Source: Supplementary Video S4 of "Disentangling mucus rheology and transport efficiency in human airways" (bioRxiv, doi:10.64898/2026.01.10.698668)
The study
The authors grow human bronchial epithelium from primary cells of healthy donors at an air-liquid interface, where ciliated cells move mucus in rotating vortices. They measure mucus transport, mucus mechanics (by tracking small beads) and ciliary beating.

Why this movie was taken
Bead tracking needs Brownian motion, which ciliary activity masks, so the authors tested cinnamaldehyde, a compound reported to act on mitochondrial ATP production. It was added to the basal medium at 22.5 mM. Three panels side by side show the culture at t = 0, 20 and 40 min after addition; the panels carry no time labels, so left-to-right order is presumed. Greyscale video microscopy, apparently without fluorescent label; no colour marker. The printed clock (0.00 to 2.03 s) is time within each short clip, not time since treatment. At 150 frames this is about 0.014 s per frame; the related figure states 25 fps, so the true frame rate is unsure. Scale bar 20 µm in each panel.

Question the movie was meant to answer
What is the ciliary activity at each of the three times after cinnamaldehyde addition, and does it differ between them?

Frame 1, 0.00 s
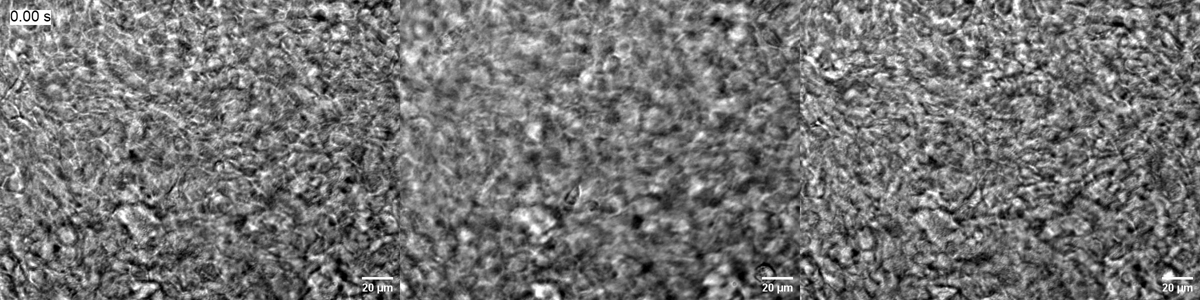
The human bronchial epithelium is seen here from its air-facing side, as a crowded sheet of ciliated cells mixed with mucus-secreting cells above basal cells. In airway epithelium generally, each ciliated cell carries a couple of hundred cilia, whose axonemal dyneins hydrolyse ATP to slide microtubules and bend the shaft, typically several to over ten times per second. Mitochondria crowded under the apical surface supply much of that ATP (PMC10927548), and coordinated strokes push the overlying mucus, in these cultures as rotating vortices. Cinnamaldehyde, entering from the basal medium, should test this dependence: if it cuts mitochondrial ATP, dyneins should slow or stall, leaving beads in the mucus to move by Brownian motion alone.

In all three states the epithelium is still a continuous, densely textured layer with no obvious gaps, and the shared pattern of bright and dark cells shows that the same patch was followed. The presumed 20 min state looks blurrier, with broader blotches. Its sharp-edged body sits where the t = 0 state shows a narrow dark cleft, so it is probably a feature of the surface seen at another focus rather than passing debris, and it is not evidence of injury. Without label, refractive differences blend cilia, cell surfaces and mucus, and a single instant cannot show beating. Ciliary activity is therefore still undetermined at every time point.

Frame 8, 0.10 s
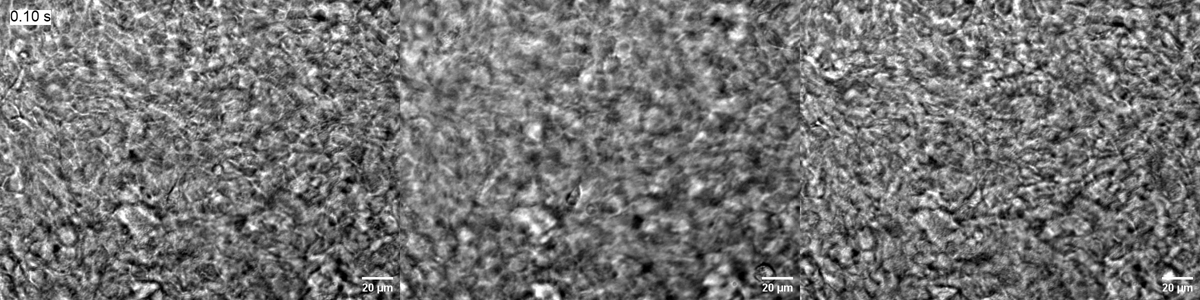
In the presumed t = 0 state, the cilia appear to be beating. Fine texture at the apical surface shifts from instant to instant over most of the field while the larger cell outlines stay put. One round body, about 6 µm across and probably carried by cilia, swings a few micrometres one way until about 0.05 s, then returns about 5 µm, past its start, by 0.10 s. A reversal this quick fits cyclic, dynein-driven bending better than steady mucus flow or Brownian drift, and means these cells still have ATP to spend. The swing is not yet a full cycle, so no beat rate can be read.

The presumed 20 min epithelium is not still either. Fine contrast changes across much of its surface, and a round particle about 7 µm across, beside the sharp-edged body, moves about 3 µm and turns from a dark spot into a pale ring while neighbouring cells keep their places. Dyneins there are probably still cycling. Only the 40 min state holds its pattern throughout, as arrested cilia would, although one short interval cannot establish arrest.

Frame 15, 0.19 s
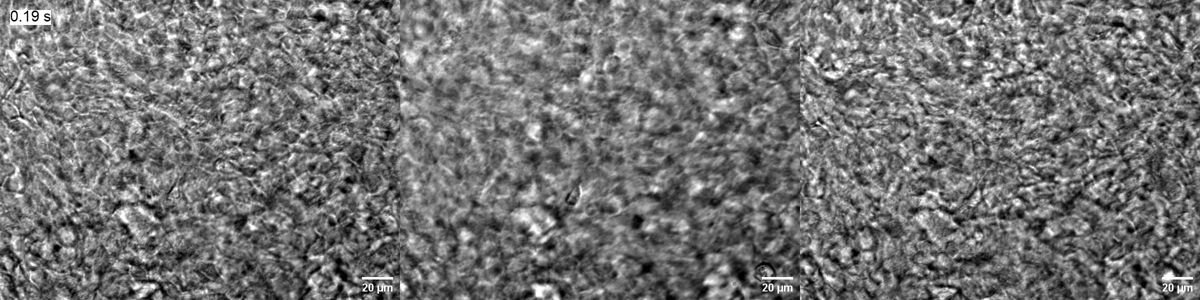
In the presumed t = 0 epithelium, the cilia appear to be entering another stroke. The round body I followed earlier creeps about a micrometre further on its return, lingers until about 0.15 s, then swings 3 to 4 µm the other way by 0.19 s, while the larger cell outlines around it stay fixed. This second reversal strengthens the case for repeated dynein-driven bending, with ATP still available. Steady mucus flow would carry the body onward, and sample drift would move its neighbours too. The body passes its starting point in the same direction at about 0.18 s, so one beat lasts roughly that long: between 5 and 6 per second by the clock, or about 2 at 25 fps, from this one body.

In the presumed 20 min state, the round particle rests as a pale ring at the end of its swing, while fine contrast keeps changing over much of the surface. A pause this long at one end would suit a slower stroke. The 40 min state again holds its pattern, probably because beating there is strongly reduced; ATP loss remains an inference.

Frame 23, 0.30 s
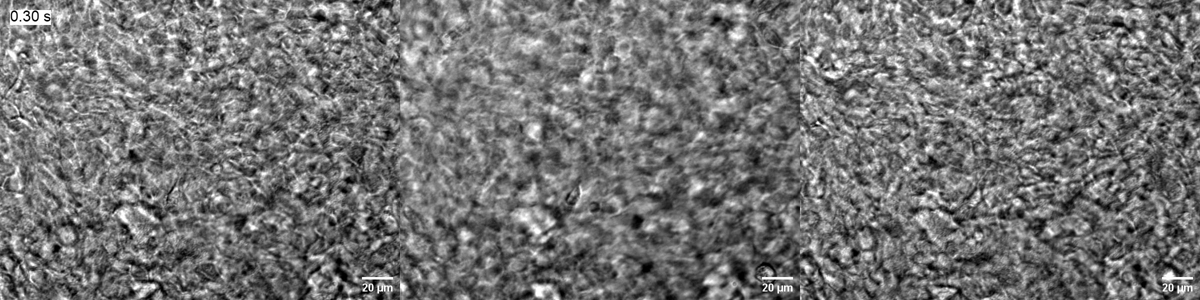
The cilia in the presumed t = 0 epithelium complete another stroke, so dyneins there still seem to be cycling on available ATP. The round body edges 1 to 2 µm further along its swing, reaches that limit at about 0.22 s, then travels back roughly 4 to 5 µm by 0.29 s and pauses. Its neighbours stay in place. It also alternates between a compact bright spot and a ring, perhaps because it tilts or changes height as the cilia bend. The two limits at this end, near 0.05 and 0.22 s, lie about 0.18 s apart, again between 5 and 6 beats per second by the clock, or about 2 at 25 fps. Its pauses are longer at one end than the other, but I cannot tell power from recovery stroke.

The presumed 20 min epithelium shows its own, slower reversal: the round particle leaves its resting place after about 0.20 s and travels back about 3 µm by 0.30 s, turning from a pale ring into a dark spot. It has now gone out and returned in about 0.3 s, which suits cilia still beating at a reduced rate. The 40 min state shows no such oscillation.

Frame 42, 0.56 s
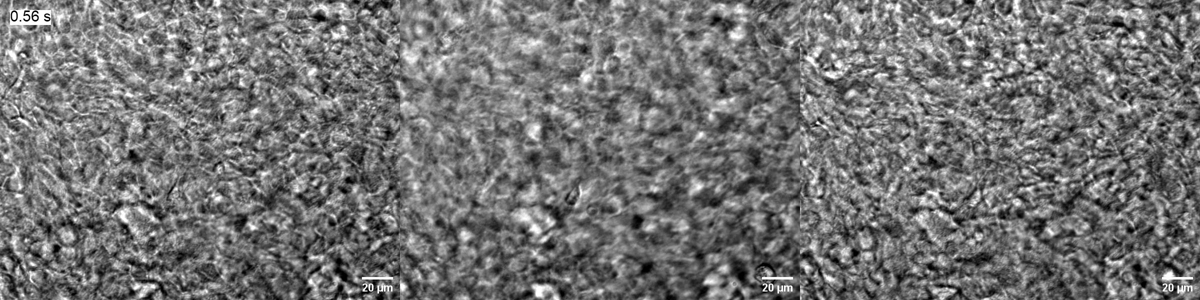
In the presumed 20 min epithelium, the cilia complete another slow stroke. The round particle beside the sharp-edged body stays dark at one end of its swing until about 0.38 s, then moves about 3 µm to the other end by 0.46 s, becomes a pale ring and rests there through 0.56 s. Its neighbours keep their place and sharpness, so this is local displacement, probably partly in depth, rather than drift or refocusing of the whole field. It last rested here at about 0.16 s, so the cycle takes roughly 0.35 s: about 3 beats per second by the clock, or 1 at 25 fps. Fine contrast changes over much of the rest of the surface too, so the slow beating is probably widespread, with dyneins cycling more slowly, as reduced ATP would cause.

In the presumed t = 0 state, the round body reaches its far limit at about 0.41 s, returns 4 to 5 µm by 0.50 s and sets out again. That is 0.19 s after the previous limit, so the rate holds at a little over 5 per second by the clock. The 40 min state holds its pattern throughout, consistent with near-arrest.

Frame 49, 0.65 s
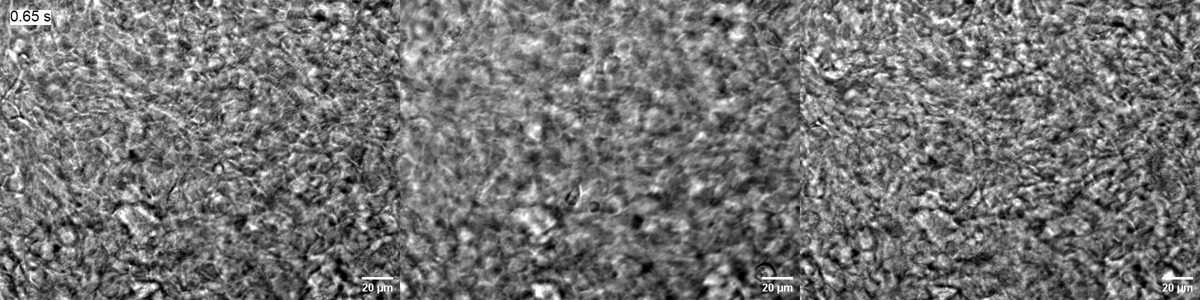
The epithelium at t = 0 keeps beating fastest of the three, with fine apical texture reworking itself over a fixed cell sheet. Its round body reaches one limit at about 0.60 s and travels back 2 to 3 µm by 0.65 s, close to 0.19 s after its previous limit, while neighbouring borders keep their places. This is what cilia bending above stationary cell bodies would produce, with dyneins still supplied with ATP. Neighbouring patches do not change together, so the cells are probably at different stroke phases.

In the presumed 20 min state, the round particle leaves its pale resting place and darkens as it moves back by 0.65 s, in the second half of a cycle lasting roughly 0.35 s. This supports slowed beating with a rhythm of its own rather than isolated twitches. The 40 min state holds its pattern, still consistent with near-arrest.

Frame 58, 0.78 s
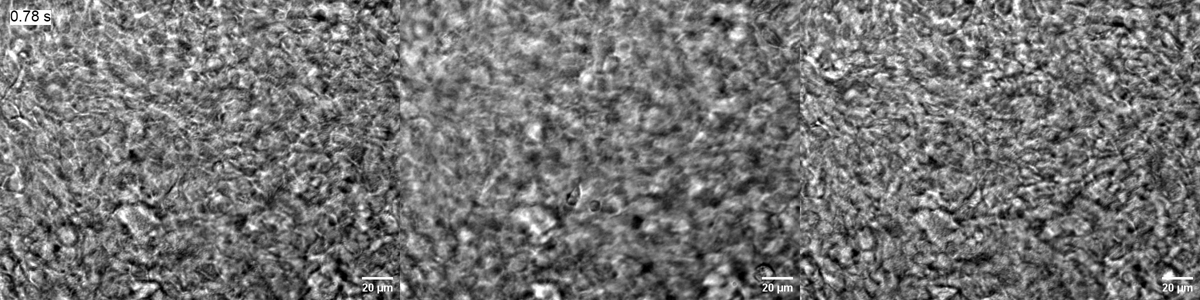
The epithelium at t = 0 keeps reworking its apical texture over stationary cells, so its cilia are still beating on available ATP. The round body shifts 1 to 2 µm to one limit at about 0.71 s, then starts back, covering 2 to 3 µm by 0.78 s. This swing is smaller than the earlier 4 to 5 µm but falls where the rhythm predicts, so the stroke or its grip on the body varies while the rate holds at a little over 5 per second by the clock.

In the presumed 20 min state, the round particle reaches the end of its return at about 0.74 s with a paler centre, then turns and darkens again by 0.78 s. The sharp-edged body changes outline as if tilting, while surrounding cells hold still. Turning points about 0.38 s apart (near 0.35 and 0.74 s) fit slow, repeated strokes of the cilia beneath. The 40 min state shows no resolvable motion, still favouring near-arrest; ATP itself is not measured here.

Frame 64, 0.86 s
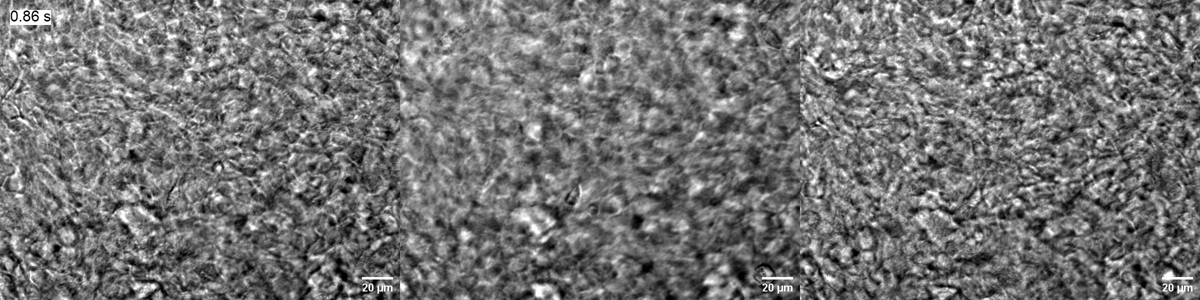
In the presumed 20 min epithelium, ciliary motion continues as a slow, repeated beat. The round particle beside the sharp-edged body, dark at about 0.79 s, moves about 3 µm and becomes a paler ring by 0.86 s, while neighbouring cells stay fixed. It reached this end at about 0.16 and 0.53 s as well, so the visits lie roughly 0.35 s apart: close to 3 cycles per second by the clock, or 1 at 25 fps. Three evenly spaced visits are hard to explain by passive rocking in mucus and suit dyneins cycling slowly, perhaps on limited ATP. Fine contrast elsewhere in the field also keeps changing.

The epithelium at t = 0 still reworks its fine apical texture over fixed cells, and its round body turns at about 0.80 to 0.82 s and heads back. The 40 min state shows no resolvable motion, so the states differ by rate first (t = 0 faster than 20 min) and then by presence of beating (near-arrest at 40 min).

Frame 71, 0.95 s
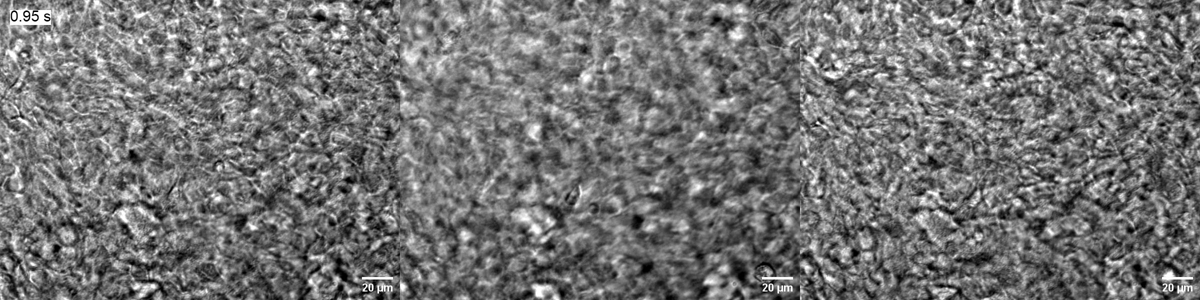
The cilia of the presumed t = 0 epithelium keep beating, here with a small stroke. The round body edges to one limit at about 0.90 s and is drifting back by 0.95 s, staying within about 1 to 1.5 µm, while fine streaks and small bright patches change between fixed cell borders. The turn falls 0.19 s after the one at 0.71 s, so the rhythm continues even when the swing shrinks, perhaps because mucus couples the body loosely to the strokes.

In the presumed 20 min state, the round particle rests near one end of its swing and darkens again by 0.95 s. The same long rest followed its arrivals near 0.16 and 0.53 s, so this belongs to the slow cycle rather than an irregular return. The 40 min state shows no resolvable motion, still consistent with near-arrest.

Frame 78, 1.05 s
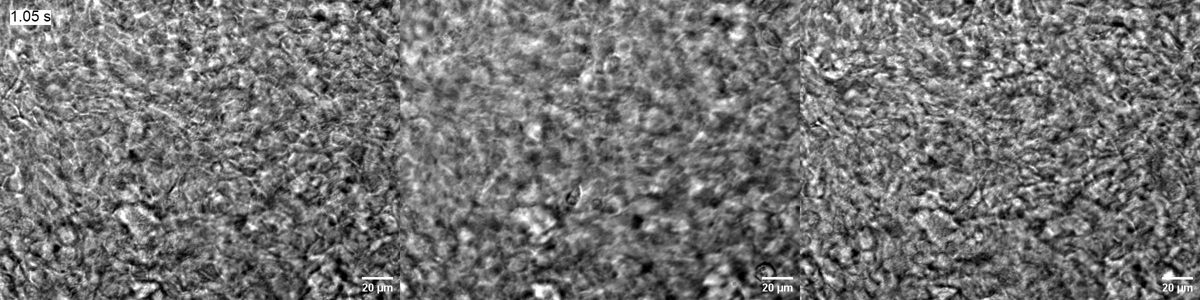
Cilia in the presumed t = 0 epithelium probably complete much of another stroke cycle here. The round body is carried about 2 µm one way by 0.98 s, blurs into a pale, enlarged outline until about 1.01 s, then sharpens as it swings back 2 to 3 µm by 1.05 s. Nearby cell borders and the large bright cell stay fixed. The change in focus suggests that it also lifts or tilts, as an object on bending cilia would. Its limit near 0.99 s comes 0.17 to 0.19 s after the one before, so the beat stays at a little over 5 per second by the clock, or about 2 at 25 fps.

In the presumed 20 min state, the round particle moves back 2 to 3 µm and pales by 1.05 s, nearing the end it last reached at about 0.74 s, which again gives a cycle of about a third of a second. The 40 min state still shows no resolvable motion.

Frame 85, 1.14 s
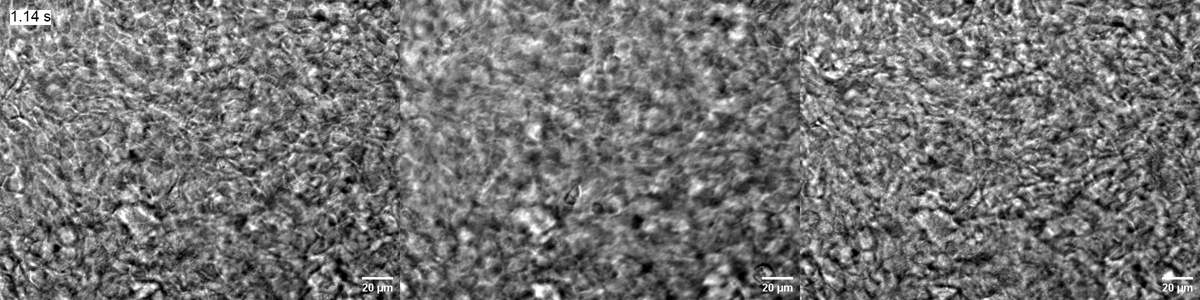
Cilia in the presumed t = 0 epithelium carry the round body through another stroke: from one limit at about 1.06 s it travels roughly 3 µm to the other by 1.14 s, its outline becoming broad and mottled, while a dark cell and a bright cell nearby hold their places. The cycle is somewhat short this time, about 0.15 to 0.16 s since its last visit, so beats vary around the usual 0.19 s. Fine striations flicker over the same cells throughout, with no clear moment at which they line up, so wider coordination between neighbouring cells is not shown here.

In the presumed 20 min state, the round particle turns as a pale ring at about 1.08 s, some 0.35 s after its last visit to this end, and is moving back and darkening by 1.14 s while the surrounding cells hold still. This fits another slow stroke. The 40 min state still shows no resolvable motion, consistent with near-arrest.

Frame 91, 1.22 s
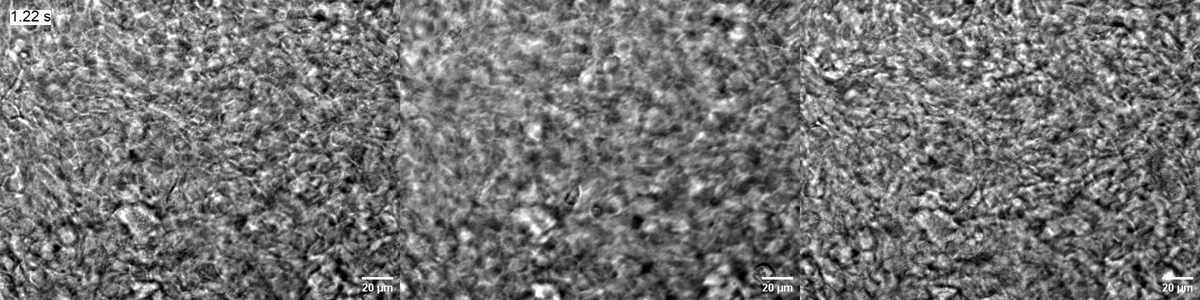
The cilia of the presumed t = 0 epithelium keep beating through this interval. The round body leaves its limit at about 1.14 to 1.16 s, returns 3 to 4 µm by 1.20 s and then pales into a faint ring at the other end, probably changing height as well. Fine apical streaks brighten and fade over stationary cell bodies at the same time. This covers about half of the 0.19 s cycle, so the rate is unchanged.

In the presumed 20 min state, the round particle reaches one end of its swing by about 1.17 s and rests there as a dark spot through 1.22 s. A long rest at this end has followed each earlier stroke, so the lack of movement is a phase of the slow beat, not a stop. The 40 min state again shows no resolvable motion.

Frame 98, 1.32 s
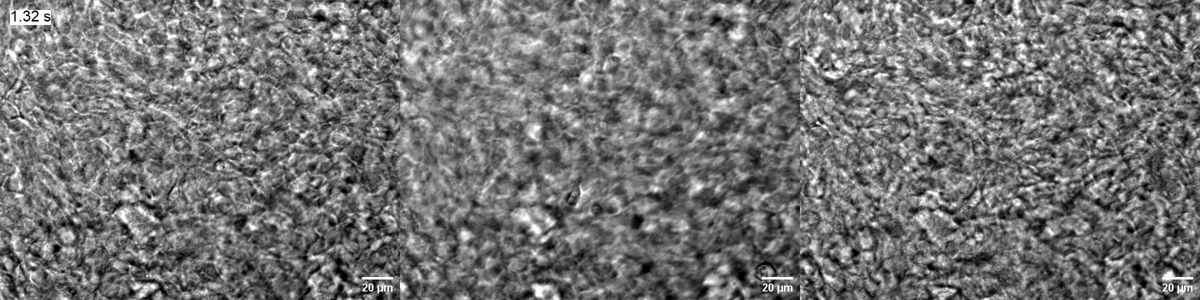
The epithelium at t = 0 still beats, with cilia carrying the round body from one end of its swing toward the other above cells that stay put. The body lingers as a faint ring until about 1.27 s, regains its dark rim at 1.28 s, then moves 2 to 3 µm by 1.32 s. It is the same body followed from the start, briefly out of focus, so the strokes probably lift or tilt it as well as swing it. Fine texture around it continues to change between fixed borders, and no return is complete.

In the presumed 20 min state, the round particle rests at one end of its swing as a dark spot until about 1.28 s and has just begun to move back by 1.32 s. The rest of about 0.1 s fits a slow stroke rather than a failed one. The 40 min state again shows no resolvable motion, so the difference from both other states persists.

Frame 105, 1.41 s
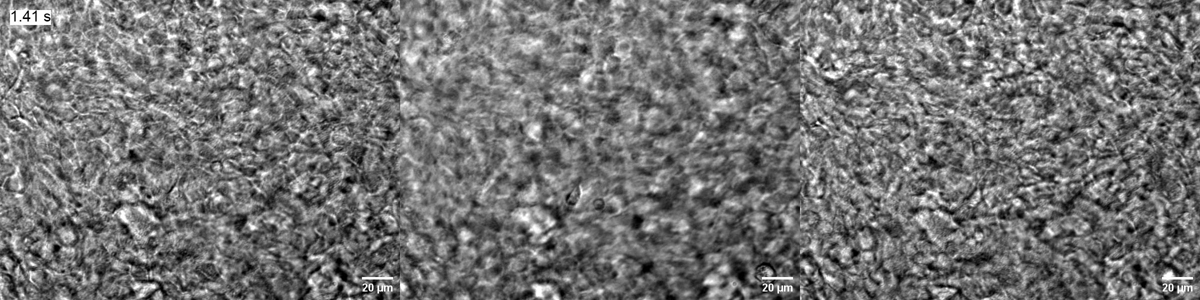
Cilia in the presumed t = 0 epithelium drive another reversal here, so dyneins there still appear supplied with ATP. The round body edges about 1 µm one way by 1.35 s, turns, and swings back roughly 2 to 3 µm by 1.39 s. It then lingers there through 1.41 s, while the cell outlines and bright spots around it stay fixed. Its limit near 1.34 s comes about 0.2 s after the one near 1.14 s, so the rate of a little over 5 beats per second by the clock still holds.

In the presumed 20 min state, the round particle goes from a dark spot to a paler ring, shifted about 2 to 3 µm, while its neighbours hold still. It last reached this end at about 1.08 s, which again gives a cycle of about a third of a second and a slow but continuing beat. The 40 min state shows no resolvable motion.

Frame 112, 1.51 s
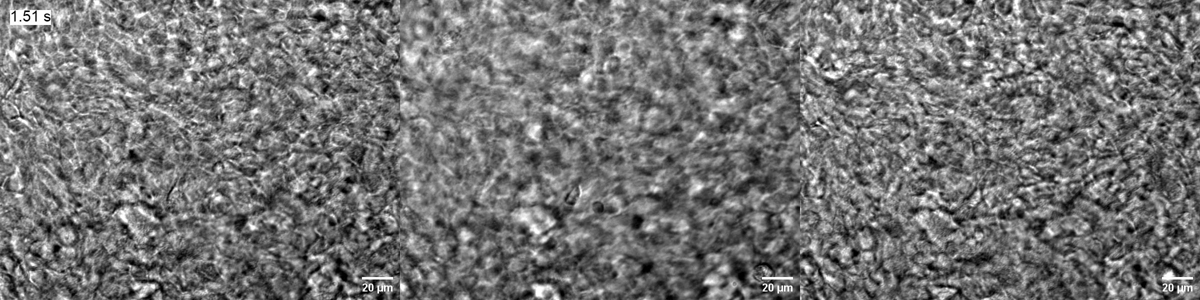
Cilia in the presumed t = 0 epithelium keep beating, but for this interval the round body is in the resting part of its swing. It shifts only about 1 to 2 µm, reaching its limit at about 1.47 s and edging back by 1.51 s, with its rim changing contrast while the dark cell and thin borders beside it hold still. The limits at this end were about 0.2 s apart throughout, so a quiet spell of under 0.1 s does not mean a missed beat; fine texture elsewhere keeps changing.

In the presumed 20 min state, the round particle turns from a paler ring back into a dark spot as it moves about 2 µm between 1.47 and 1.51 s, with its neighbours in place. The pale phase came about 0.35 s after the last one, so the slow beat continues. The 40 min state shows no resolvable motion.

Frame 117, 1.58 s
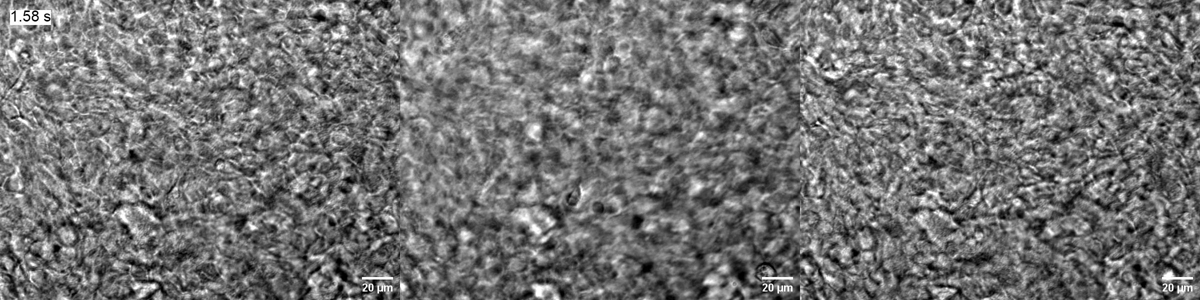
Ciliary beating in the presumed 20 min epithelium continues at its slow rate. The round particle reaches one end of its swing as a dark spot at about 1.55 s, roughly 0.33 s after its last visit, and is still dark at 1.58 s as it starts back. The sharp-edged body, about 10 µm long, widens over the same interval and its centre dims, without moving sideways by a clear amount, so it is probably tilting. The large bright cell and thin bright strands nearby stay fixed, which argues against drift or refocusing of the whole field. Strokes beneath both objects would rock them in this way, although no single bending cilium is resolved.

The epithelium at t = 0 still beats faster: its round body reaches a limit at about 1.55 s, some 0.2 s after the last, and turns back by 1.58 s. The 40 min state shows no resolvable motion.

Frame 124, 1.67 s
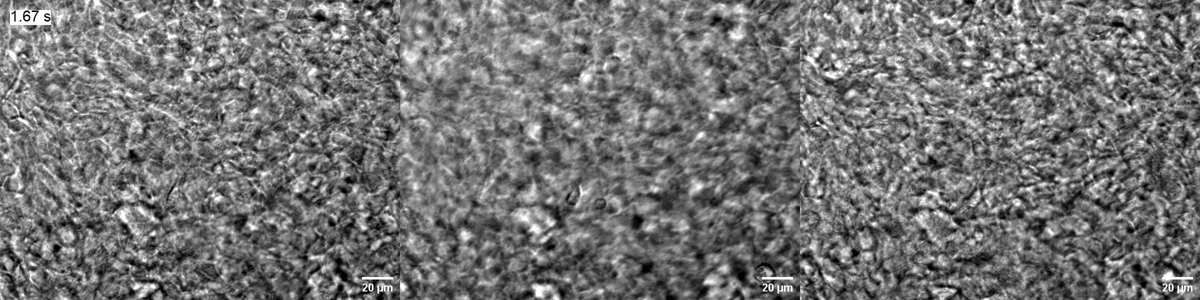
Cilia in the presumed t = 0 epithelium keep beating: the round body returns 2 to 3 µm from its limit by about 1.63 s and rests there, while cell borders hold their places and fine striations change contrast from instant to instant. Its arrival comes about 0.18 s after the one near 1.47 s, so the rate is unchanged.

In the presumed 20 min state, the round particle travels about 3 µm from 1.58 to 1.66 s and turns from a dark spot into a dark-rimmed ring, while the sharp-edged body narrows again. Both objects reverse while surrounding cells stay put, as they would above the same beating cilia. The particle is back at this end sooner than usual, about a quarter of a second after its last visit, so the slow beat is not perfectly regular. The 40 min state again shows no resolvable motion.

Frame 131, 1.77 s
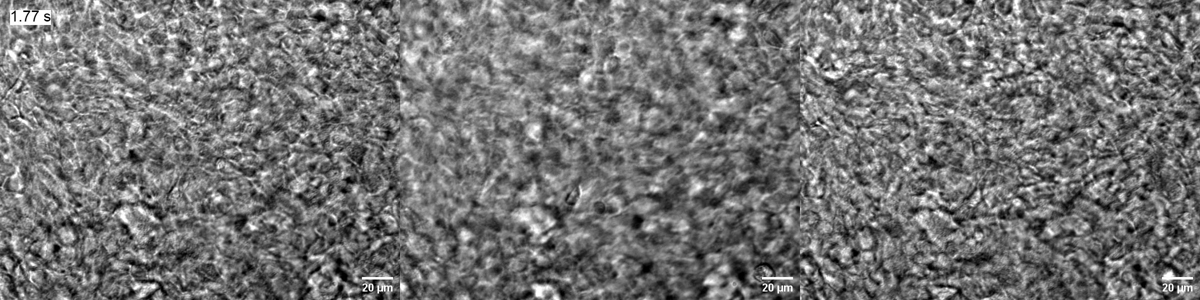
Cilia in the presumed t = 0 epithelium make another stroke: the round body leaves its resting end at about 1.70 s and is carried roughly 4 µm to its other limit by 1.76 s, blurring as it goes, about 0.2 s after its last visit there. The branched border and thin cell outlines hold their positions. Over the clip so far the body has swung about one place without being carried away, so it is probably tethered and says nothing about the speed of mucus, which in airway cultures generally moves at tens of micrometres per second.

In the presumed 20 min state, the round particle turns at about 1.68 s and moves back 2 to 3 µm by 1.77 s, darkening as it goes. Unlike the body at t = 0, it has also crept about 4 µm sideways since the start of the clip, roughly 2 to 3 µm per second by the clock, so the slow strokes may still push mucus a little. The 40 min state shows no resolvable motion, still favouring near-arrest.

